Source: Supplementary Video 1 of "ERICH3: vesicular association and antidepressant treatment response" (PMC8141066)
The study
The authors characterise ERICH3, a little-known glutamate-rich protein whose gene came up in a genome-wide study of plasma serotonin in patients with depression. They ask which brain cells and protein forms express it, which proteins it binds, and whether it affects serotonin in cultured cells.

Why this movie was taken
Clathrin heavy chain (CLTC), a protein of clathrin-coated vesicles, was one candidate partner, and the authors wanted to follow both proteins in living cells. Human SK-N-SH neuroblastoma cells overexpress mCherry-tagged ERICH3 (red) together with GFP-tagged CLTC (green); places where both signals are strong appear yellow. A companion movie shows the control, untagged mCherry with GFP-CLTC. Single merged two-colour panel, 100 frames, 512 by 512 pixels. The related still figure is given as ×100 magnification. Which ERICH3 isoform was used, the frame interval, the total duration and the scale are not stated, and no clock or scale bar is visible in the first and last frames.

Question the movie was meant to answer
Where are tagged ERICH3 and tagged CLTC in a living cell, how do their distributions compare, and do they change position over time?

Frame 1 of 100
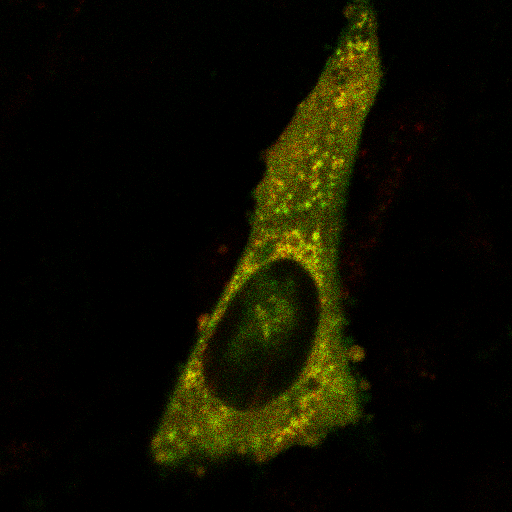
Clathrin heavy chains join in threes, with light chains, into triskelia that cycle between a soluble cytosolic pool and coats on membrane. In other cells, adaptors recruit them to the plasma membrane, trans-Golgi network and endosomes, and Hsc70 with auxilin strips the coat after a vesicle pinches off. Here a neuroblastoma cell overexpresses GFP-CLTC and mCherry-ERICH3, and the experiment asks whether ERICH3 occupies the same compartments and moves with them.

In this elongated, tapering cell, both proteins already share much of the cytoplasm. A diffuse haze of each probably represents soluble protein, while puncta carrying both signals stud the process and crowd around the nucleus. The dense patch at the nuclear pole facing the process could be Golgi and endosomal membrane, though no organelle marker confirms this. The match is incomplete: some puncta and the thin cell margins are richer in CLTC, whereas several rounded bodies at the surface, possibly blebs or shed vesicles, are relatively richer in ERICH3. The nucleus largely excludes both; the weak, CLTC-weighted patch within it may be cytoplasm above or below the focal plane.

Shared puncta show proximity at light-microscope resolution, not binding, and overexpression could broaden both distributions. One frame cannot show whether the puncta travel.

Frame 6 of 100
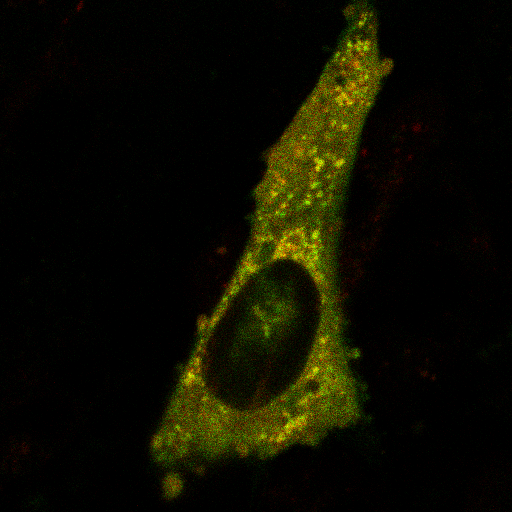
The cell surface is blebbing while the shared puncta shuffle locally. In other cells, blebs form when membrane detaches from the actomyosin cortex and pressure drives cytosol outward; a rebuilt cortex can then pull them back (PMC3989058). That probably explains the rounded protrusion that emerges near the process tip in the last two frames, while the body beside the nucleus shrinks to a small knob. A larger body appears below the rear corner in the same two frames; it could be attached out of focus or already free. The new bodies carry both proteins in nearly the cell's own proportions, as expected if soluble ERICH3 and CLTC flow in with the cytosol.

Inside, double-positive puncta rearrange over short distances in the process and near the nucleus, without an obvious long directed run. Where the CLTC pattern changes, the ERICH3 pattern changes with it, so the two proteins seem to ride on the same structures as these shift. That shows shared local movement, not directed joint transport or binding. The patch over the nucleus resolves into a stable branched line, making a cytoplasm-filled fold of the nuclear envelope more plausible than diffuse out-of-focus cytoplasm alone.

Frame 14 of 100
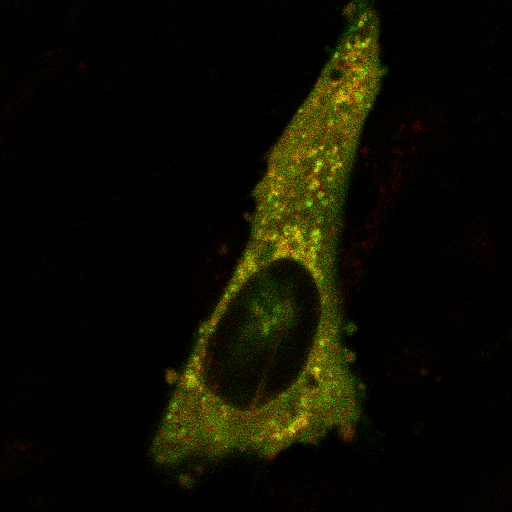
The cell is running repeated bleb cycles, with fast expansion and slower retraction. A body beside the nucleus reaches full size within about two frames, then shrinks over the next several; another on the opposite side follows soon after, and a third starts at the rear corner as the earlier process bleb collapses to a stub. This asymmetry fits pressure-driven inflation followed by actomyosin rebuilding, though neither is labelled. The body below the other rear corner also shrinks, favouring an attached bleb over a free vesicle.

Several blebs start relatively ERICH3-rich and become CLTC-weighted as they shrink. Perhaps soluble ERICH3 enters readily and drains back, while clathrin lags or stays with the membrane.

Inside, shared puncta still shuffle locally, and the juxtanuclear cluster holds its place. An ERICH3-weighted streak across the rear of the nucleus contrasts with the CLTC-weighted branched line, so the two distributions overlap without being identical; the streak could be another fold or a filament.

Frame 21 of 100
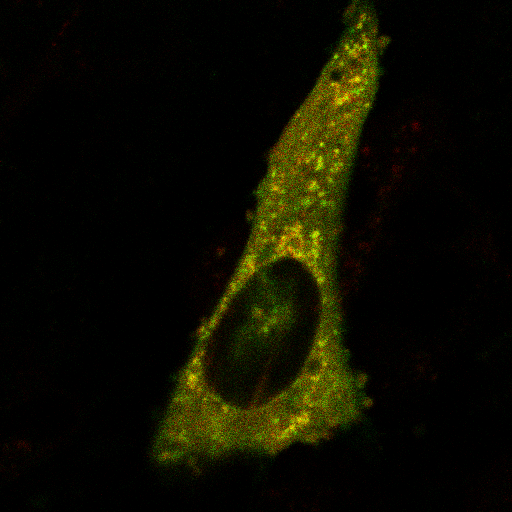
The cell moves an internal compartment for the first time: the round void beside the nucleus, possibly a vacuole, squeezes past a bright double-positive spot and travels roughly its own diameter toward the process in about six frames. It narrows as it passes and is round again beyond it, still excluding both proteins. A deformable, fluid-filled organelle pushed or pulled along the nuclear flank would look like this; nothing here shows which force moves it. The juxtanuclear cluster and the rear patch meanwhile keep their places while nearby puncta jostle, as expected of anchored membranes with small carriers around them.

Blebbing continues, with old sites closing as new ones open. The ERICH3-rich bleb at the rear corner is pulled in within a few frames, while the blebs beside the nucleus and below the other corner fade more gradually. Small double-positive blebs then emerge along the rear flank and near the process tip. The cell outline otherwise barely changes, so these are probably brief local failures of cortex-membrane attachment rather than whole-cell collapse.

Within the nuclear outline, the branched line now carries a few double-positive spots, supporting cytoplasm in a fold or over the nucleus and softening its CLTC-only character. The ERICH3-weighted streak persists, so it is a lasting structure.

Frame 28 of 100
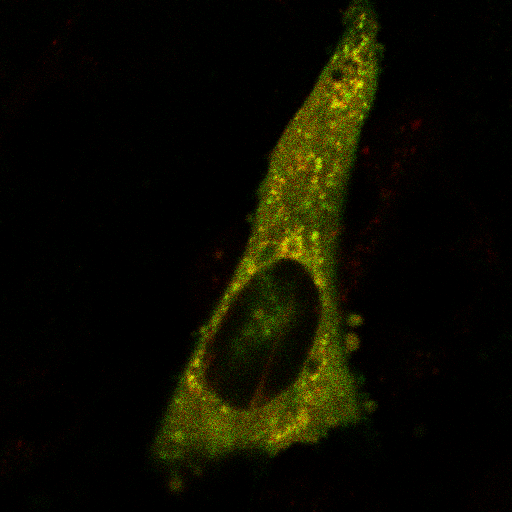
Bleb turnover continues in the cell, now with a clear contrast between young and ageing blebs. A bleb at the rear corner swells within about two frames, ERICH3-weighted, then over several frames becomes smaller, dimmer and CLTC-weighted. As it fades, two more blebs inflate in turn beside the nucleus: the first is nearly full-sized when it is first distinct, the second only just appearing at the end. Another appears at the opposite rear corner. The newest hold the two proteins in about the cell's own proportions, or slightly more ERICH3, while the old one has shifted toward CLTC, so mCherry bleaching across the whole cell cannot easily explain the shift. Different entry or retention of the two proteins remains plausible, though drift through focus could contribute.

Inside, shared puncta regroup near the process tip, around a round void that excludes both proteins and has been distinct there since about frame 9. The juxtanuclear cluster shows a clear ring without leaving its site, perhaps membranes arranged around a lumen. The perinuclear void rests at its new place and keeps its size. The ERICH3-weighted streak also persists. Overlap remains extensive, but no long shared run is evident.

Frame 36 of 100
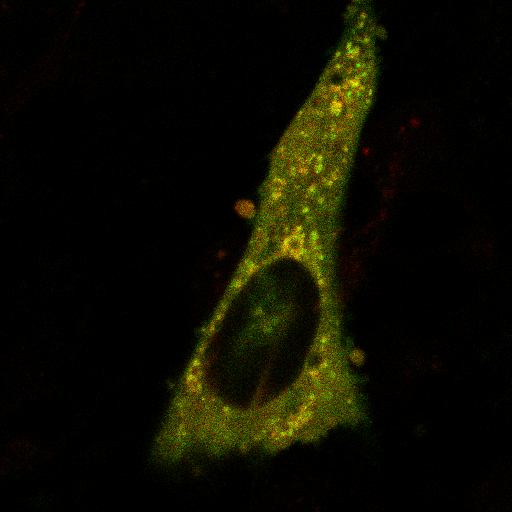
The cell keeps blebbing, and each new bleb seems to sample its soluble protein. One on the process flank grows from a small bud to full size in about a frame, evenly filled, free of bright puncta and strongly ERICH3-weighted, with about 1.7 times the cell's own ERICH3-to-CLTC signal. Clathrin triskelia are large and partly held in coats, so ERICH3 may simply enter faster. A delay between the two channels is an unlikely cause, because puncta of the two proteins coincide best within one frame and neither leads the other.

Beside the nucleus, the lower bleb enlarges further before shrinking over several frames. Another then forms just rearward of it, suggesting a locally weak cortex that fails repeatedly. The rear-corner bleb fades away, while a small one persists near the process tip.

Inside, the juxtanuclear ring stays open and fixed, so it is a lasting structure. Puncta in the process regroup into a few compact double-positive spots, again without a traceable long run.

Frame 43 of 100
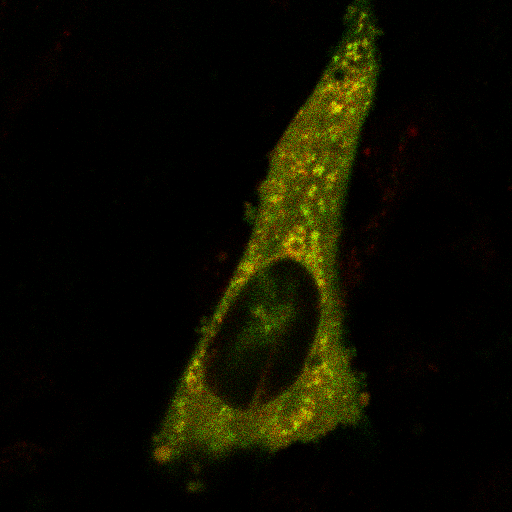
The cell carries another round of blebs through, and the process-flank bleb shows a full retraction. After its abrupt inflation it stays round and ERICH3-weighted for about three frames, then crumples into a small, irregular, CLTC-weighted tag. That fits a rebuilt actomyosin cortex wrinkling the membrane and squeezing soluble ERICH3 back, while some CLTC stays, perhaps on membrane. The bias persists after growth stops, so faster entry during inflation is not the whole story; the new bleb may simply hold little CLTC-bearing membrane.

The bleb beside the nucleus withdraws over similar frames. Late in the interval, fresh ERICH3-weighted blebs swell at both rear corners, and a paler body brightens below the rear edge.

Inside, the juxtanuclear ring and both lines across the nucleus hold. The rear patch resolves into compact double-positive spots, and the perinuclear void becomes smaller and less distinct, either shrinking or leaving focus. Faint, punctate mCherry-channel signal alongside the cell lacks visible CLTC and outlines a second, tapering cell. It need not be ERICH3: similar puncta fill the neighbours of the companion movie's untagged-mCherry cell. Autofluorescent lysosomes, or mCherry lodged in lysosomes where GFP is quenched by acid, could both produce it (PMC3931630 for the tag artefact).

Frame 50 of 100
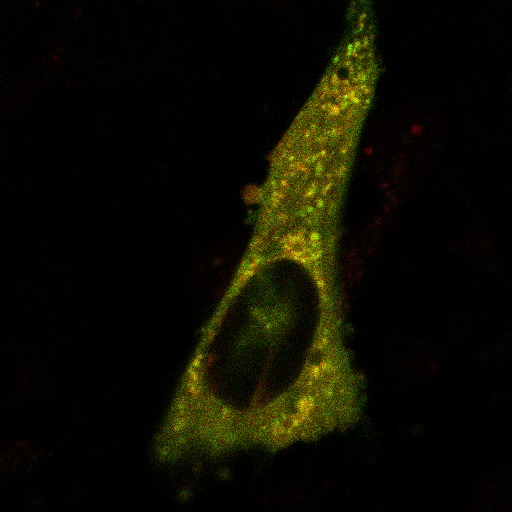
The cell re-blebs almost where it last retracted. A bud appears on the process flank just tipward of the old CLTC-weighted tag, reaches full size within about two frames, then holds and slightly shrinks while the tag remains beside it. ERICH3 dominates the new bleb, at nearly twice its share in the cell body, but not its neighbour, so bleb age seems to matter more than location or focus. A weakly rebuilt cortex could explain the repeated failure. Across the cell, a small bleb beside the nucleus fills with both proteins, then shrinks to a CLTC-weighted remnant, and the ERICH3-rich bleb at one rear corner subsides.

Inside, the juxtanuclear ring keeps its lumen at the same site, although its rim looks more ragged by the end, so the open form as well as the site is lasting. A compact, CLTC-weighted body sits beside it throughout, so neighbouring membranes differ in their balance of the two proteins. The perinuclear void is distinct again, so its fading was probably focus rather than loss. Puncta still shuffle locally, and the brightest mCherry-only spots in the neighbouring cell barely move.

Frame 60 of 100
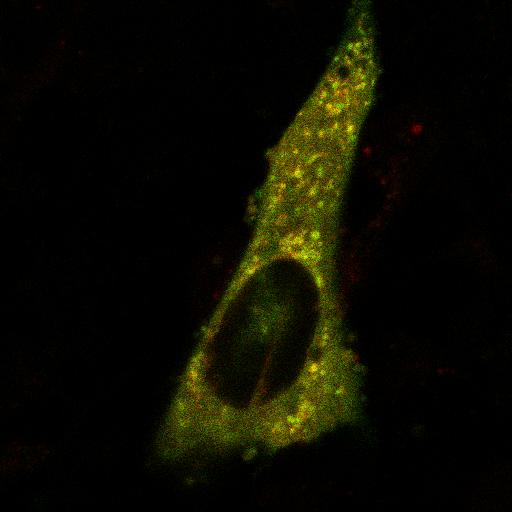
The cell pulls in the process-flank bleb, and the ERICH3 bias fades early in that retraction. ERICH3 dominates at the start, but within about two frames the smaller bleb is paler and more balanced, then collapses toward the old tag. This second cycle at one site supports soluble ERICH3 leaving more readily than CLTC. The tag is not purely a CLTC remnant, though: a tiny ERICH3-weighted body briefly appears there and shrinks, so small blebs may re-form on it. Midway, other buds open at the rear flank and below the rear edge; the latter grows, then becomes CLTC-weighted.

Inside, a compact double-positive spot appears near the process margin and stays there for most of the interval, while a short double-positive rod persists nearby, possibly a tubular endosome. Both suggest tethered membranes carrying the two proteins rather than free carriers. The juxtanuclear ring stays open through most of the interval and blurs only near its end, so the structure persists even when its lumen is less sharp. Over the nucleus, the branched line blurs into spots while the ERICH3-weighted streak stays sharp, suggesting separate structures or different depths.

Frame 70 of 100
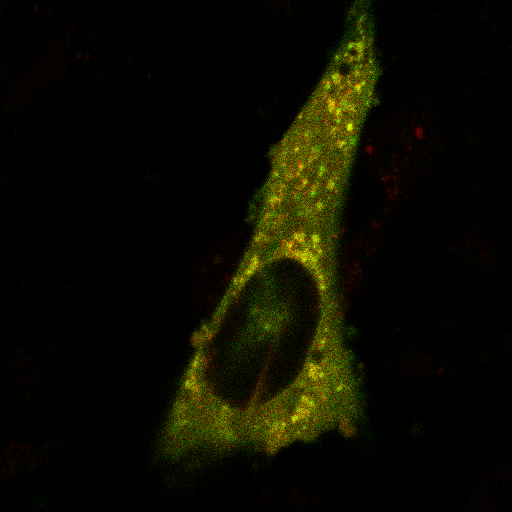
The cell keeps failing and repairing its cortex at several sites. Beside the nucleus, a bleb and a smaller companion inflate within about two frames; the larger holds briefly, then shrinks over the next five or so to a faint CLTC-weighted remnant. Meanwhile an ERICH3-weighted bleb grows at the nearby rear corner, and another opens on the opposite side of the nucleus at the end.

The remnant resembles the cell's thin margins, which are also CLTC-weighted. Both probably hold little cytosol relative to membrane, so surface-associated CLTC could dominate there without any selective export of ERICH3. A thicker optical section in the GFP channel could produce a similar bias.

Inside, the margin spot and the double-positive rod in the process both hold their places, the rod looking thinner and at times beaded, supporting tethered structures. Near the tip, double-positive puncta still crowd around the long-lived round void, with smaller dark patches between them. The juxtanuclear ring is blurred for several frames and then sharpens again beside a second small loop at the same site, again without visible long-range transport.

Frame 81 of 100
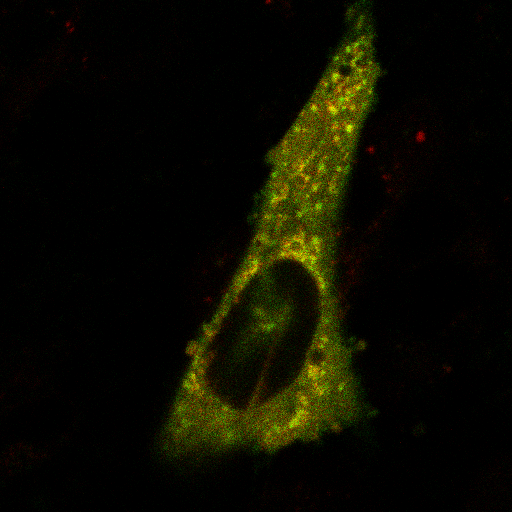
The cell now re-inflates small blebs directly on thin, CLTC-weighted remnants and margins. At the far rear corner, a pair of small round blebs appears near frame 75, then shrinks over about six frames to a faint CLTC-weighted trace. Another buds beside the nucleus on the remnant left by the last bleb and persists to the end. These blebs are small yet still contain clear ERICH3 signal, so small size alone cannot explain its weakness in remnants; fresh cytosolic inflow probably matters more. On the opposite nuclear flank, an older bleb pales while an ERICH3-richer one forms just rearward, again suggesting repeated failure of a weak local cortex.

Inside, the juxtanuclear loops, the void beside the nucleus and the ERICH3-weighted streak stay put. The branched line over the nucleus sharpens again with double-positive spots, so its earlier blurring was probably focus rather than disassembly. Shared puncta still rearrange locally, without a traceable long run.

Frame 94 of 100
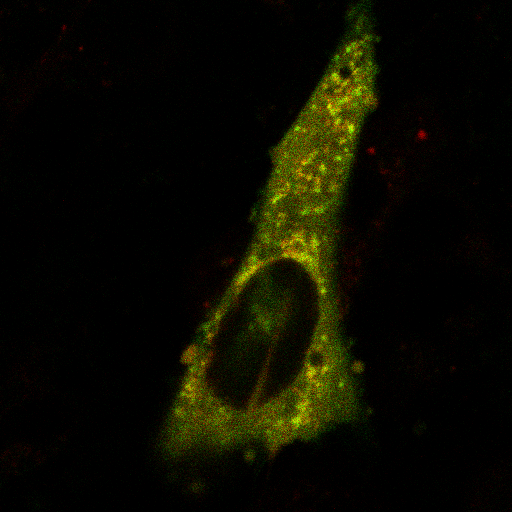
The cell's bleb cycle now suggests where the remaining CLTC may sit. On one nuclear flank, an ERICH3-weighted bleb swells over frames 83–87, then becomes a CLTC-weighted rim around a dim centre instead of fading evenly. That fits CLTC held at the membrane or cortex while soluble ERICH3 leaves, although an unlabelled vacuole inside or a shift in focus could also hollow it out. A fresh ERICH3-rich bleb opens just rearward by frame 92, so young and ageing blebs again differ side by side. Below the rear edge, another bleb is ERICH3-rich at frame 90 but small and CLTC-weighted four frames later. A bleb also forms on the opposite flank at the end.

The rear margin draws into a point from which a fine ERICH3-containing thread trails. A CLTC-weighted thread beside it has been there since the first frames, so these are probably long-standing retraction fibres rather than products of a fresh withdrawal.

Near the base of the process, a CLTC-weighted bar forms across the cytoplasm and then breaks into separate spots, while the older double-positive rod stays put; both could be tubular endosomes or aligned carriers, and neither makes a traceable long run. The juxtanuclear cluster and ERICH3-weighted streak remain anchored.

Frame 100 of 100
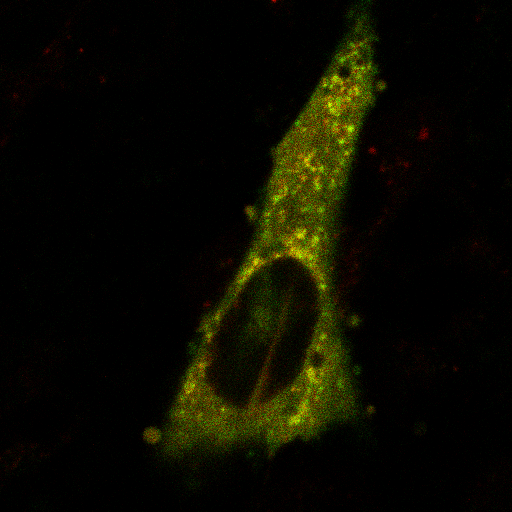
The cell ends the movie still blebbing, with retraction and inflation running side by side. The ERICH3-rich bleb on one nuclear flank loses its ERICH3 bias within about three frames and is a small CLTC-weighted remnant after six; its counterpart opposite dwindles to a CLTC-weighted dot as another opens tipward. A bleb below the rear edge brightens, then fades to a CLTC-weighted trace. The rear corner then inflates a new ERICH3-containing bleb within about two frames, and the old process-flank tag swells again. The repeated cycle fits soluble ERICH3 following cytosol while some CLTC stays at the surface. The companion untagged-mCherry cell shows no such blebs, so it cannot say whether ERICH3 or merely a soluble tag explains this.

Over the nucleus, the streak now reaches almost to the far side as the branched line blurs, supporting different depths and a slight focus change. Its base carries clear CLTC too, so only its outer part is strongly ERICH3-weighted.

Shared puncta still rearrange locally and the two proteins shift together, while the juxtanuclear cluster stays anchored but loses its clear ring. In the companion cell, untagged mCherry fills the nucleus and its puncta do not coincide with CLTC, so the overlap seen here probably depends on ERICH3. Binding and long-range joint transport are not established.

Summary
Clathrin triskelia exchange between soluble cytosol and membrane coats in other cells. Here, GFP-CLTC and mCherry-ERICH3 share a cytoplasmic haze and many puncta from frame 1 to frame 100, both low in the nucleus. The juxtanuclear cluster, possibly Golgi or endosomal membrane, stays anchored; its ring form is present through most of the movie, blurs around frames 60–68 and is no longer clear by frame 100. Puncta rearrange locally, the two proteins shifting together, with no detectable excess of long directed runs. A round void beside the nucleus, possibly a vacuole, slips past a bright spot toward the process in frames 14–20, then creeps a little further; another sits near the process tip throughout.

The surface is far more active. From about frame 5 to the end, blebs inflate within roughly one to two frames and usually shrink over several, often reopening at the same sites. Local cortex failure followed by actomyosin repair is the likely cause, though neither is labelled. Young blebs often carry more ERICH3 relative to CLTC than the cell body, up to nearly twofold, and ageing remnants less (frames 36–43, 50–60, 83–100), probably because soluble ERICH3 follows cytosol while some CLTC stays at the surface. The cell seems to narrow slightly at its rear but does not collapse; fading signal accounts for part of that. Frame interval is unknown, so rates are only relative.

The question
The movie answers much of it for this one overexpressing cell. Both proteins occupy the cytoplasm, the juxtanuclear cluster and many shared puncta throughout (frames 1, 21, 43, 70, 100). Their fine patterns are closely matched (pixel correlation about 0.7 after removing the broad haze), whereas in the companion movie untagged mCherry shows no such match with CLTC (about 0.01) and fills the nucleus. That argues against bleed-through or the tag alone, though the control is also one cell and equal imaging settings are not stated. The overlap is incomplete: thin margins, old bleb remnants and a spot beside the juxtanuclear ring are CLTC-weighted, while young blebs and the outer part of the streak across the nucleus are ERICH3-weighted.

Both distributions change locally. Puncta tracked separately in the two channels move together over short distances, so local co-movement is shown; directed joint transport is not, and proximity at this resolution cannot establish binding. The control cell does not bleb, so it cannot test whether ERICH3 itself causes the bleb pattern.

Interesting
First, blebs shift from ERICH3-weighted to CLTC-weighted as they age. This could mean ERICH3 is more mobile while CLTC is retained at membrane or cortex. I am confident of the shift: it recurs in almost every bleb measured, whole-cell bleaching is too small and slow to cause it, and the channels show no measurable time lag. I am less sure of its cause. Photobleaching recovery of both proteins, a membrane marker, swapped tags and blebbing cells with untagged mCherry would test it; blebbistatin would test whether myosin drives retraction.

Second, an ERICH3-weighted streak across the nucleus strengthens through the movie and reaches almost the far side by frame 96. It could be a nuclear-envelope groove or a cytoskeletal filament bundle. CLTC rises in its base too, while the branched line blurs late, so slow focus drift may explain the growth; its identity is a guess. A z-stack with lamin, tubulin and vimentin markers, plus untagged mCherry, would distinguish these.

Third, mCherry-channel puncta in a neighbouring cell lack visible CLTC. Similar puncta occur in neighbours of the untagged-mCherry cell, so they probably are not specific to ERICH3. Autofluorescence, or mCherry lodged in lysosomes where acid quenches GFP, would fit. LysoTracker, pH neutralisation and untransfected cells would help.

